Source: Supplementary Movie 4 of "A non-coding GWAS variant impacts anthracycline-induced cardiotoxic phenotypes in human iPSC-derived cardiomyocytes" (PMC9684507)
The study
The authors use cardiomyocytes made from human induced pluripotent stem cells to ask whether a non-coding variant, rs28714259 (G major allele, A allele linked by earlier genetic studies to heart failure after anthracycline chemotherapy), affects how heart cells respond to doxorubicin, with or without dexamethasone (a glucocorticoid) given beforehand.

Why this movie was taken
It is the control condition for the A/A genotype (homozygous for the risk allele), to be compared with A/A cells given doxorubicin, with or without dexamethasone, and with matching G/G movies. Control cells received only the vehicles, 0.1% ethanol for 24 h and then 0.1% DMSO for 24 h. Single panel: 10x phase contrast of a cardiomyocyte syncytium at 37 °C and 5% CO2, with no fluorescent marker. The methods give 15 s of recording per field, converted to a 12 frames-per-second movie; the stated 5 ms acquisition interval does not match the 188 frames, so the exact frame spacing is unsure. No clock or scale bar is visible in the frames supplied.

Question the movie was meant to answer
Do these cells contract under control conditions and, if so, how strongly, how often and where in the field?

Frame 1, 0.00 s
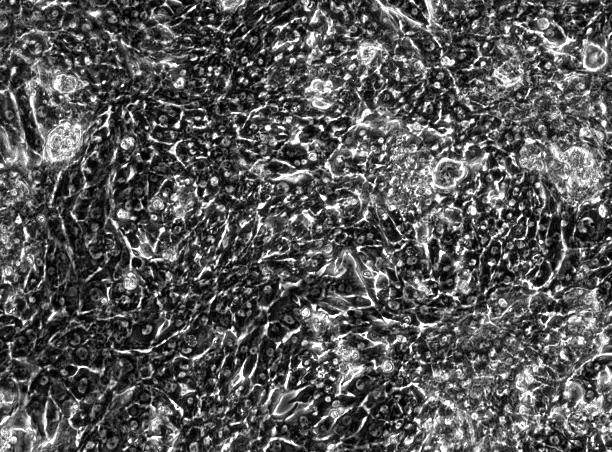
This is a near-confluent sheet of human iPSC-derived cardiomyocytes, homozygous for the risk allele and given only vehicle. In such cultures, pacemaker-like cells depolarise spontaneously and gap junctions pass the action potential to their neighbours. Calcium entering through L-type channels releases more from the sarcoplasmic reticulum, and the sarcomeres shorten until calcium is pumped away. Because the cells are joined mechanically as well as electrically, a beat should tug the whole sheet, including any passive cells within it. Doxorubicin can damage this machinery through topoisomerase IIβ, mitochondria and calcium handling, so this movie sets the A/A baseline for beat strength, rate and location.

Here the cells lie tightly packed, with round nuclei and prominent nucleoli in dark, spread cytoplasm, and phase-bright seams where cells meet or leave narrow gaps. In places they align in parallel, as below the rounded clusters in the close-up, which would probably give shortening a local direction; elsewhere they show little common orientation. The granular mounds and bright-rimmed round bodies are probably multilayered clumps, vacuolated cells or dying cells lying on the sheet, but phase contrast cannot identify them. The layer looks largely intact and attached. One frame cannot show whether it is contracting or resting, so this is only a reference position for later displacement.

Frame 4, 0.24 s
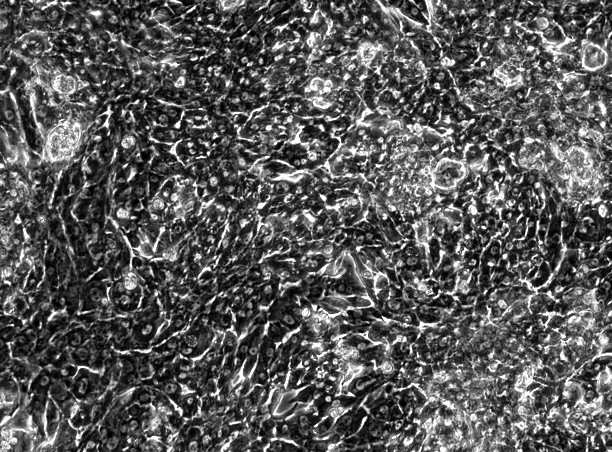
The sheet contracts. Within a single frame, by 0.08 s, cells across the whole field leave their starting positions, and they stay displaced through 0.24 s. Calcium-driven sarcomere shortening fits this sudden start; migration or spreading would be far too slow, and a focus shift would not make neighbouring structures approach one another. The clearest sign of shortening is near the field's left edge, where two large round clusters are drawn toward each other by about a sixth of a nuclear diameter each, so the cells between them have shortened.

That pull then eases by 0.16 to 0.24 s, while the granular area below the curved seam and the cells of the upper central layer go on moving to a held position. Strongly activated cells probably win a brief tug-of-war before their neighbours reach full tension and pull them part of the way back. The bright-rimmed body beside the granular mound is carried along too, so passive cells or clumps ride on the sheet.

The average movement is only about 6% of a nuclear diameter, and up to about a quarter in the most mobile patches. Movements point different ways a few cells apart and nearly cancel over the field, as expected when cells lack common alignment and hold one another in place. No beat rate can be read yet.

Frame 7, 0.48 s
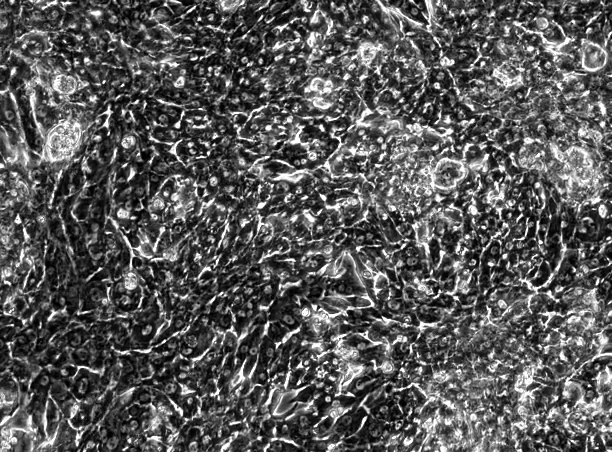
The sheet is still contracted here, holding a mechanical plateau rather than resting. From 0.24 to 0.48 s the cells stay at nearly the positions they took when shortening began, with the average displacement almost constant. The seams and nuclei look still because tension is being held, which is easy to mistake for diastole when only neighbouring moments are compared.

A plateau of a few tenths of a second suits a ventricular-like action potential, whose long depolarised phase keeps L-type channels open and calcium high, so myosin heads keep cycling while adhesions and neighbours prevent much further shortening. That explanation comes from other work on cardiomyocytes; phase contrast reports neither voltage nor calcium.

Some redistribution continues inside the plateau. The two round clusters near the left edge have given up most of their early approach, whereas the granular area below the curved seam stays displaced by nearly a fifth of a nuclear diameter, though it is beginning to ease. Stronger or less firmly anchored cells probably keep their shortening while others are stretched back. The resting reference for this sheet is therefore the starting position at 0.00 s, not the still layer seen here.

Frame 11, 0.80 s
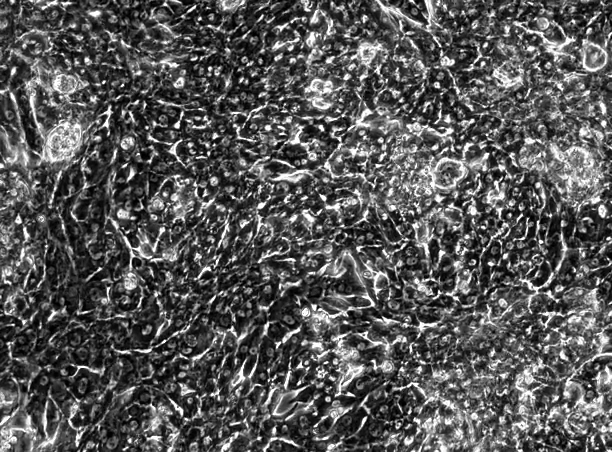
The sheet relaxes and then rests. The cells begin to move back at 0.56 s and are almost at their 0.00 s positions by 0.64 s, everywhere in the field and in every direction in which they had been pulled. The opening of the crowded granular area below the curved seam, and the small shift of the round body there, belong to this recoil and are not a new contraction. Through 0.80 s the layer then stays still.

This completes one beat: shortening by 0.08 s, a hold of about half a second, and return by 0.64 s. The full return to the starting shape confirms that the earlier movement was a contraction, because a focus step or stage drift would not undo many locally different displacements at once. Falling calcium, pumped back by SERCA and extruded by the sodium-calcium exchanger, lets the cross-bridges detach, and stretched titin, junctions and matrix adhesions probably supply the recoil.

The release takes only one or two frames, faster than might be expected for slow calcium reuptake. The cells are now in diastole, when pacemaker-like cells would be drifting toward threshold, which phase contrast cannot show.

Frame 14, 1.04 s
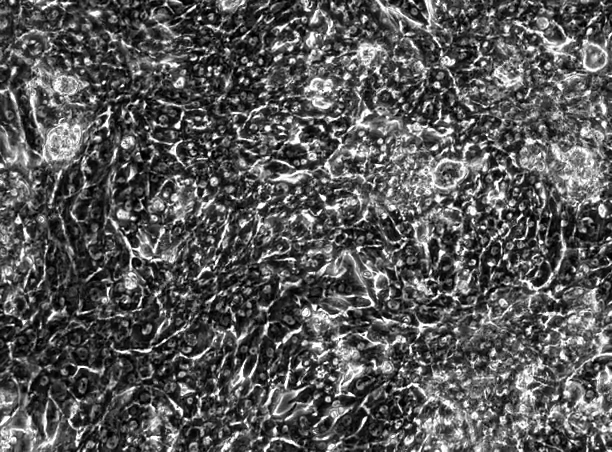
The sheet rests until 0.96 s and then starts its second contraction at 1.04 s. From 0.80 to 0.96 s the cells keep their diastolic positions. At 1.04 s they are displaced again across the field, at about three quarters of the earlier early peak, so this frame probably catches shortening while it is still developing. The two round clusters near the left edge approach each other as before, and the bright-rimmed body beside the granular mound moves by about half as much.

The same cells move in the same directions as in the first beat, which argues for a repeating excitation of one coupled tissue rather than for local, unrelated twitches. A pacemaker-like group probably reaches threshold and gap junctions carry the action potential across the layer. No travelling front is visible. That is expected: paced sheets of such cells conduct at about 0.2 metres per second (PMC7511828), which would cross a field of this kind within a single frame.

Onset to onset is about 0.96 s, so a first estimate of the rhythm is about one beat per second, if the frame times are right. Small displacement still says nothing about the force held against adhesions and neighbours.

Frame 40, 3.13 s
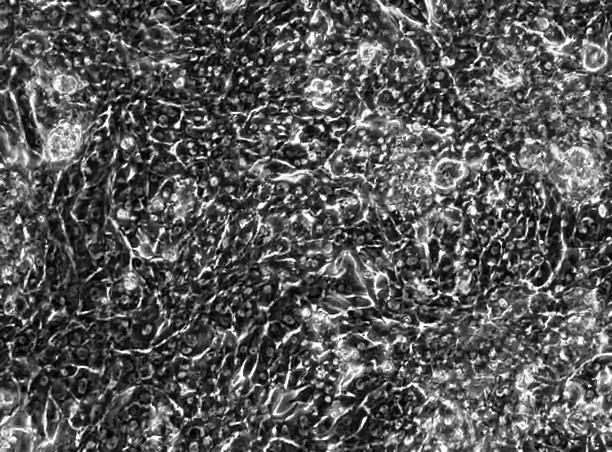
The A/A sheet beats steadily and is at the end of a diastolic interval at 3.13 s. It finishes the contraction that began at 1.04 s by 1.68 s, contracts again at 2.09 s and is back near rest by about 2.73 s. Onsets are therefore about a second apart. The near match between 1.04 s and 3.13 s in coarse appearance hides this, because each beat moves cells only slightly and then reverses completely.

The later beat repeats the first: a sudden field-wide pull, strongest at the left-edge clusters, followed by a plateau in which the lower granular area and the upper central layer stay most displaced. Such repeatability suggests that the arrangement of strong, weak and firmly anchored cells, fixed by cell orientation and adhesion, sets where shortening appears, while the excitation arrives much the same each time.

Relaxation after the 2.09 s beat leaves a small residual that decays over several frames. In similar sheets relaxation has a fast and a slow phase, attributed to SERCA and to the sodium-calcium exchanger respectively (PMC7511828); whether the tail here reflects that cannot be told without calcium imaging.

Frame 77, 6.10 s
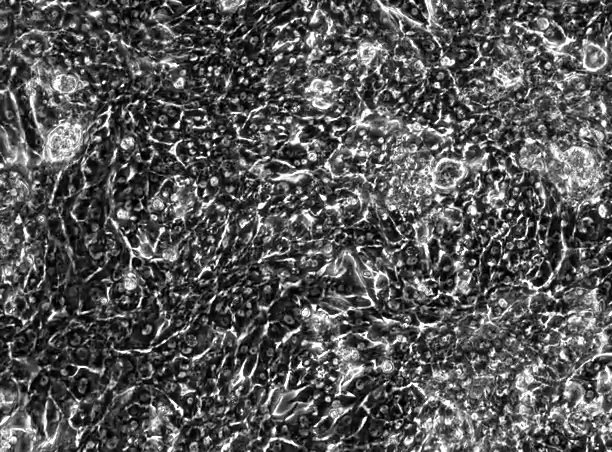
The A/A sheet completes three more beats and is in diastole at 6.10 s. Cells contract at about 3.21, 4.17 and 5.21 s and are back at rest by about 3.77, 4.73 and 5.78 s. They spend roughly half of each cycle shortened, and the interval between onsets stays close to one second, so excitation is regular.

The stretch from 5.05 to 6.10 s contains a full contraction, although its ends look alike. The parallel cells beside the curved seam move least, by only a few hundredths of a nuclear diameter, while the curved seam next to them moves about twice as far. These aligned cells may be held at both ends by their neighbours and so build tension with little length change, or they may be weakly contractile; phase contrast cannot distinguish the two.

Each beat ends with the cells returning to the same place, which fits elastic recoil by titin, junctions and matrix adhesions once calcium falls. With no new rounding, detachment or sustained shrinkage, the layer carries repeated loading without visible injury.

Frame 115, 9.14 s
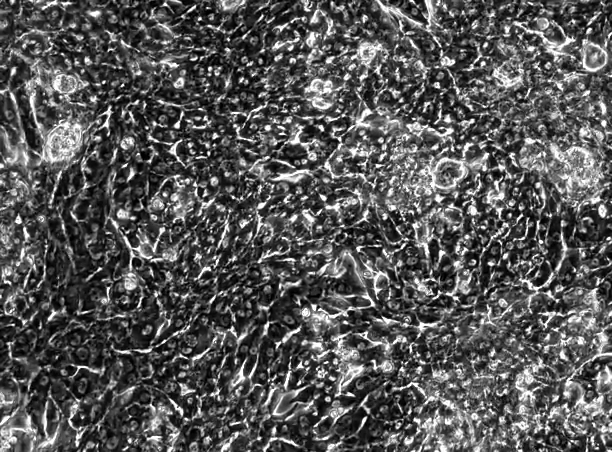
The A/A sheet beats three more times in this interval and is again in diastole at 9.14 s. Contractions begin at about 6.26, 7.30 and 8.26 s and are released by about 6.82, 7.86 and 8.90 s. The large bright-rimmed body, the cells around the granular mound and the curved seam all make a shared excursion and return with each beat, timed together but pointing in different directions.

The contracted phase lasts about the same each time, 0.56 to 0.64 s, and so does the rest, 0.4 to 0.5 s. A steady cycle with no dropped or early beats suggests a single dominant pacemaker region and good electrical coupling in this field, although that source may lie outside it.

Neighbouring cells move together, but direction changes over a few nuclear diameters and is unrelated farther away. The sheet therefore works as many small contractile patches pulling against one another, which is typical when myofibrils lack a common axis. Little net pull follows even though nearly all cells are moving, so small displacement should not be read as failure to contract.

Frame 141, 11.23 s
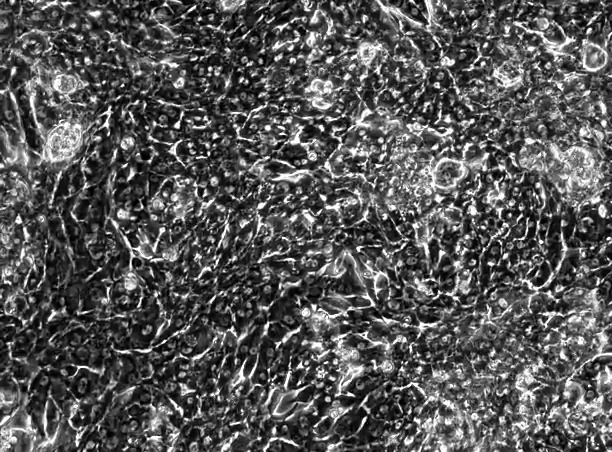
The A/A sheet beats twice more, and the small change near 11 s is the end of the second relaxation. Contractions begin at about 9.30 and 10.35 s. The first is released by about 9.95 s. In the second, the cells hold their shortened positions to about 10.83 s, return quickly at 10.91 s and are almost at rest by 10.99 s. The opening of the seam along the granular mound's upper edge, and the clearer outlines of the cells beside it, accompany this recoil. The layer then stays in diastole through 11.23 s.

The stillness from 10.43 to 10.83 s is a contraction plateau, so a steady appearance in this tissue can mean held tension as well as rest. The recoil involves the whole field, not only the mound; the mound catches the eye because its granular texture shows small displacements well.

The mound moves about as far as the average cell, so it is mechanically attached to the beating layer, but whether it contains contractile cells or is simply carried cannot be told. Nuclei, junctions and attachments return to their earlier places, with no new gaps or rounding.

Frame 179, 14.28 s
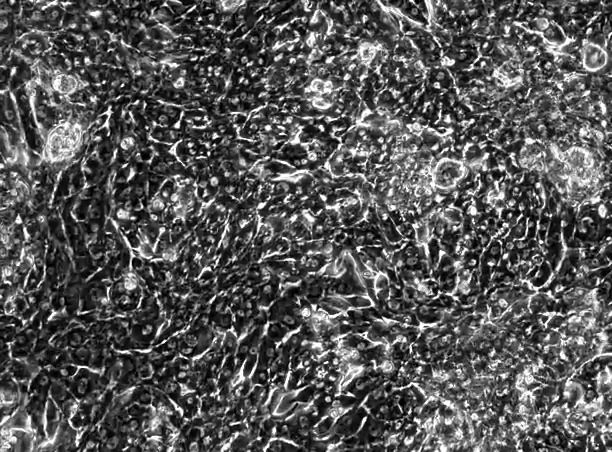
The A/A sheet completes three further beats and is at rest at 14.28 s. Contractions begin at about 11.39, 12.43 and 13.48 s and are released by about 12.03, 13.07 and 14.12 s. Between 13.24 and 14.28 s the cells therefore go through a full contraction and recovery, and the two ends match because both fall in diastole.

The rhythm has held close to one beat per second since the start, and neither the amount nor the pattern of shortening has faded. In these vehicle-treated cells, calcium release, reuptake and cross-bridge cycling must be keeping pace with every excitation; a failing sheet might be expected to alternate strong and weak beats, drop beats or drift into sustained shortening, and none of these appears.

The clusters near the left edge still approach each other at each onset and the lower granular area still shows the largest sustained movement. Adhesions and cell junctions bring each cell back to its resting place, with no new gaps, rounding or detachment. This gives a working baseline for the doxorubicin movies in rate and displacement, but not in force.

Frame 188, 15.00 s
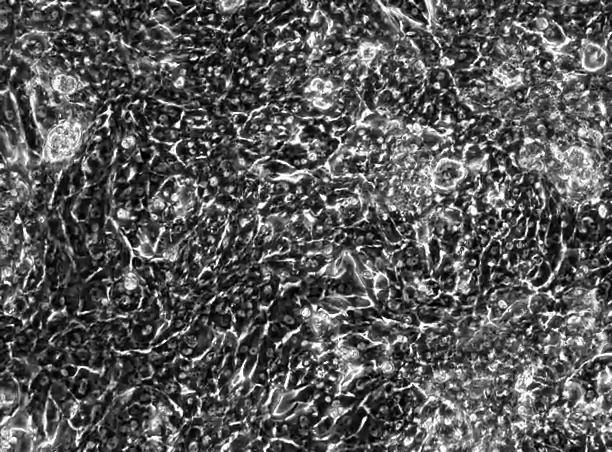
The A/A sheet rests until 14.44 s, contracts again at 14.52 s and is still shortened when the recording ends at 15.00 s. The onset again appears across the field at once: the two left-edge clusters draw together, the bright-rimmed body moves by just under a tenth of a nuclear diameter, and shortening peaks at 14.60 s before settling to a plateau. At 15.00 s the displacement has begun to fall slightly, so the film stops as relaxation starts and the recoil of this last beat is not seen.

The last beat resembles the first in size, timing and pattern, so the control cells show no sign of fatigue or rhythm change over 15 s. The same places move most each time, which points to fixed differences in cell orientation, anchoring or contractile content rather than to changing activation.

The cells stay attached and show no visible acute injury. Beating in this field is regular, synchronous within one frame and small in displacement, because shortening is spread over differently oriented, well-anchored patches. A single culture cannot link any of these features to the risk allele.

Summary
The A/A cardiomyocytes beat regularly and together throughout the recording. Each cycle starts with a sudden pull across the whole field, complete within one or two frames, in which two round clusters near the left edge are drawn toward each other. The cells then hold a contracted plateau, recoil over one to three frames and rest. The contracted phase lasts about 0.56 to 0.64 s and the rest 0.4 to 0.5 s. Pacemaker-like cells, gap-junction coupling and calcium-driven sarcomere shortening are the likely machinery, but none of them is reported directly here. The same displacement map recurs in early and late beats, resting positions are regained each time, and image sharpness barely differs between contracted and resting phases, so focus or compression cannot explain the cycle. The layer stays attached, without new gaps or rounding, from 0.00 to 15.00 s, when it is still shortened in its fifteenth beat.

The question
Largely answered. Yes, the cells contract. How often: 15 onsets, at 0.08 s and then every 12 to 14 frames until 14.52 s, or about 58 beats per minute if 188 frames span 15 s (56 at 12 frames per second). How strongly: displacement is small, on average about 6% of a nuclear diameter and up to about a quarter in the most mobile patches, and it does not fade; force cannot be read. Where: nearly the whole field moves. Sustained shortening is largest in the granular area below the curved seam and in part of the upper central layer, early transient shortening is largest around the left-edge clusters, and the parallel cells beside the curved seam move little. The matching G/G control also beats, with an onset every 23 to 30 frames and a slightly smaller mean displacement. With one field each and uncertain frame spacing this shows no genotype effect; identical differentiations of one cell line can give slow- and fast-beating ventricular cultures (PMC11221812).

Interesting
First, the rhythm is steady, with onset intervals within one frame of 13 and no regional lead that can be resolved. This fits one dominant pacemaker region driving a well-coupled sheet. Confidence in the periodicity is high, in its source low. Faster imaging of calcium or voltage, with pacing or a gap-junction blocker, would test it.

Second, the beat has two mechanical stages. Tissue around the left-edge clusters shortens first and then gives way, while other areas go on to a sustained shift, and some places reverse direction. Strong or early-activated cells may win briefly before their neighbours reach full tension. Confidence in the pattern is high, in the cause moderate to low. Traction force microscopy with troponin T staining of the same field could separate early activation from differences in force and anchoring.

Third, nearly every patch moves, yet directions are unrelated beyond several nuclear diameters, so the pulls almost cancel over the field. Granular mounds and bright-rimmed bodies move with the beat and are therefore coupled to the layer, but may be multilayered cardiomyocytes, non-myocytes or dying cells. Aligning the cells on grooves should raise net displacement if orientation is the limit; confocal imaging with cardiac, fibroblast and viability markers would identify the mounds.

